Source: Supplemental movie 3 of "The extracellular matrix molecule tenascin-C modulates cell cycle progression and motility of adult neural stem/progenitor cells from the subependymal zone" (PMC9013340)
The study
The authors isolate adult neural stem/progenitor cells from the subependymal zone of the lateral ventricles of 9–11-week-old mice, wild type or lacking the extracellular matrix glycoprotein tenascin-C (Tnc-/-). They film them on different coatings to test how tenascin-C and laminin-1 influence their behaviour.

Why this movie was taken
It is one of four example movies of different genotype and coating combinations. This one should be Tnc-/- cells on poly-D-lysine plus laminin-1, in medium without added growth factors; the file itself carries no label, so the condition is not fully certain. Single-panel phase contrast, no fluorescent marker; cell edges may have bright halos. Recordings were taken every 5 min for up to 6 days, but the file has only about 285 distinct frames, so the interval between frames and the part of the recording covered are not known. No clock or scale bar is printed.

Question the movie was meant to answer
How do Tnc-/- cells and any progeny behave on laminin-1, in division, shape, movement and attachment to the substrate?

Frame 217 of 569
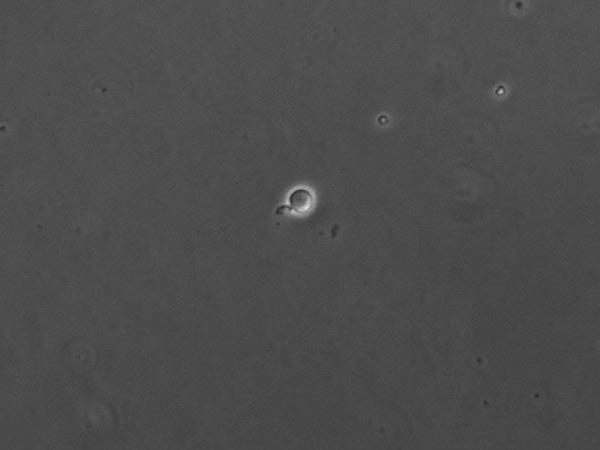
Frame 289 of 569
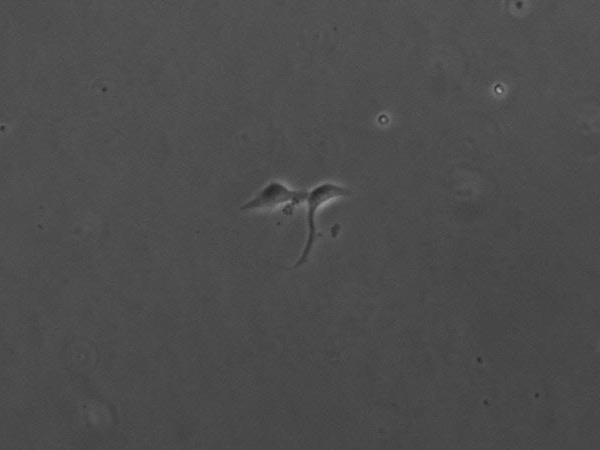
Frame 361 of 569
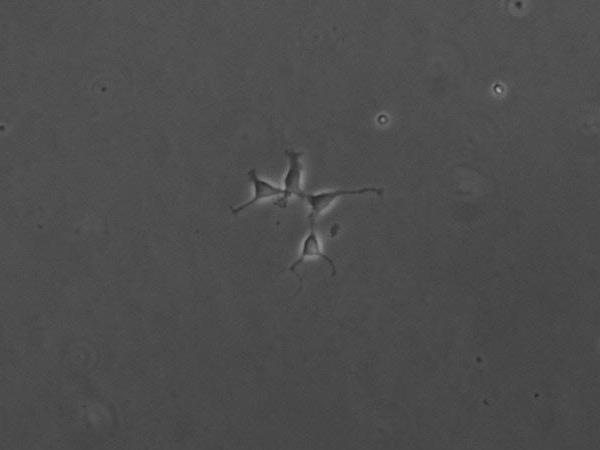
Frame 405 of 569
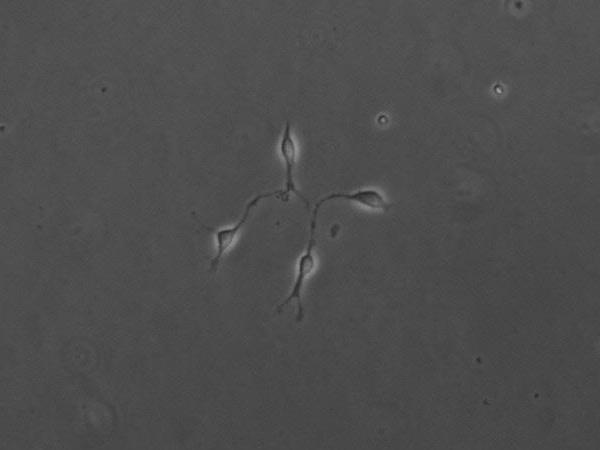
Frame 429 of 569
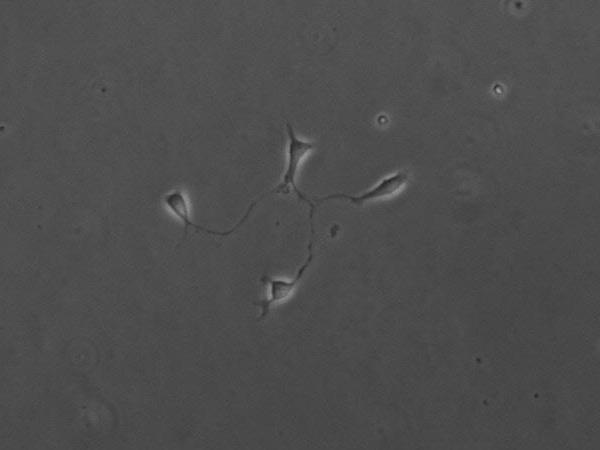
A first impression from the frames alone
One substrate path is reused across three generations and three mitoses. The founder's downward arm (195-211) runs past the small fixed particle. One daughter regrows it (228-341), the lower granddaughter keeps its tether along much of the same line (374-471), and one of her daughters regrows an inward process along the lower part of it (499-519). As late as 552-569 that sister's process again ends near the old line. Arms withdrew fully at the 217 sphere and the 487 sphere, and the fixed particle shows the field did not drift. The notes treat memory as mother to daughter; this suggests a trace lasting over 300 frames. Retraction fibres are known to guide respreading after one mitosis. Longer persistence would more likely need a physical trace: deposited or remodelled matrix, adhesive membrane left behind, or a groove or stripe already in the coating. Cells lacking tenascin-C could still deposit other matrix proteins. Which trace is involved is a guess.

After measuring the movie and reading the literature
Daughter stem cells regrow their mother's arms
When these brain stem cells round up to divide their long arms vanish from view, yet a daughter soon regrows an arm along almost the same path; in the one lineage followed for three divisions the path was passed on one step at a time and changed in between, so there is no sign of one long-lived track on the dish.

The first reader saw an arm laid by the founder cell and read it as one line on the dish, reused across three generations, suggesting a physical trace lasting over 300 frames. That longer claim fails in the only lineage where it can be tested.

The third-generation arm has no overlap with the founder's arm or with the second-generation arm, lying 10-26 px away. The reason is visible: after the second division the lower cell travels outward and leftward, trailing a tether, so the lower course is redrawn. The upper piece that the earlier stages do share was held by that persistent tether to about frame 471; it was not rediscovered. After the tether broke, that piece stayed nearly empty (mean coverage 0.05), although a tip ended beside it. The late return near 552-569 is intermittent and no better than some rotated corridors.

What holds is a one-step inheritance. In that lineage, 3 of 3 successive divisions end with a daughter sending an arm back along the mother's last path: 80%, 100% and 100% of it lies within 2.5 px, while rotated or mirrored copies never exceed 42%. A small side branch returns once. Return starts about 4-6 frames after the path empties. The fixed particle shows no drift. Counting all arms, overlap passes the null maximum in 6 of 7 divisions in this movie; the top cell fails it and the right cell barely passes. In the Tnc-/- movie on poly-D-lysine, 4 of 4 tested divisions pass, so laminin does not seem to be required (seen). That test includes some cell outline and still neighbours, so it is weaker than the traced paths. The remaining two movies have no long arms and could not be tested.

The cause is untested. Established biology offers one: rounding cells stay tethered by thin retraction fibres, and daughters respread along them (PMC7614879). Radial glia can keep a fibre so thin it is almost undetectable (PMC5290330). Phase contrast resolves no fibre here, and a short-lived adhesive footprint would look the same. Labelled membrane or matrix would be needed to tell them apart.

The source paper's searched text, Figs 2-6 and movie legends do not mention it. What is left as new is only the case: long arms of adult neural stem cells followed through three divisions. Limits: one lineage for the generational claim, non-independent null rotations, unknown frame interval, and conditions inferred from file order.

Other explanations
(1) Matrix or membrane trace lasting over 300 frames (first reader): about 5%. For: some late tips (561, 569) end near the mother's line. Against: zero overlap of third-generation arms with the founder's and second-generation paths; shared upper segment nearly unused after 475 although a tip ended beside it; late return no better than some rotated controls.
(2) Short-lived residue (integrin or membrane footprint, matrix) lasting a few to tens of frames, without fibres: about 15%. Not separable here.
(3) Pre-existing groove or stripe: under 3%. No consistent pre-arm contrast; second- and third-generation paths differ; daughters follow the newest line.
(4) Chance, drift or forced tracing: under 2% for the traced arm. Particle stable, null low, arms plain by eye. For the top cell at the third round, chance is not excluded.
(5) Speck beside the founder's arm as a local anchor: may help mitosis 1 only (inference).

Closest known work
PMC7614879 (opened), the nearest: daughters respread along retraction fibres into the mother's footprint, a one-generation shape memory. What is left as new: only the case, long curved and once branched arms of adult neural stem cells, measured over three successive divisions of one lineage.
PMC5290330 (opened): human neuroepithelial cells retract the basal process at mitosis and both daughters regrow one, often at a distinct position; radial glia keep a greatly thinned, almost undetectable fibre that thickens again in one daughter. Differs: tissue, no path overlap.
PMC7619237 (opened): isomorphic division keeps protrusions through mitosis. Differs: here the cells round up.
PMC8257581, PMC10431708 (abstract listings only): long-lived spatial memory of migration, and membranous tracks left on the substrate; the long-trace reading would need something like these.
PMC4931277 (abstract listing only): cell-shape memory across rounding biases fate.

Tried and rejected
Automatic mitosis detection: first script gave no output, second was noisy and truncated, so divisions were picked by eye. Averages of rounded frames showed no fibre, but only 3-4 frames could be averaged, so this is weak. The late-return corridor test failed its rotation control. Tether drift: its upper part stayed within about 3 px from 226 to 471, so the path change lies in the lower part. The third-round top cell did not exceed its null maximum.

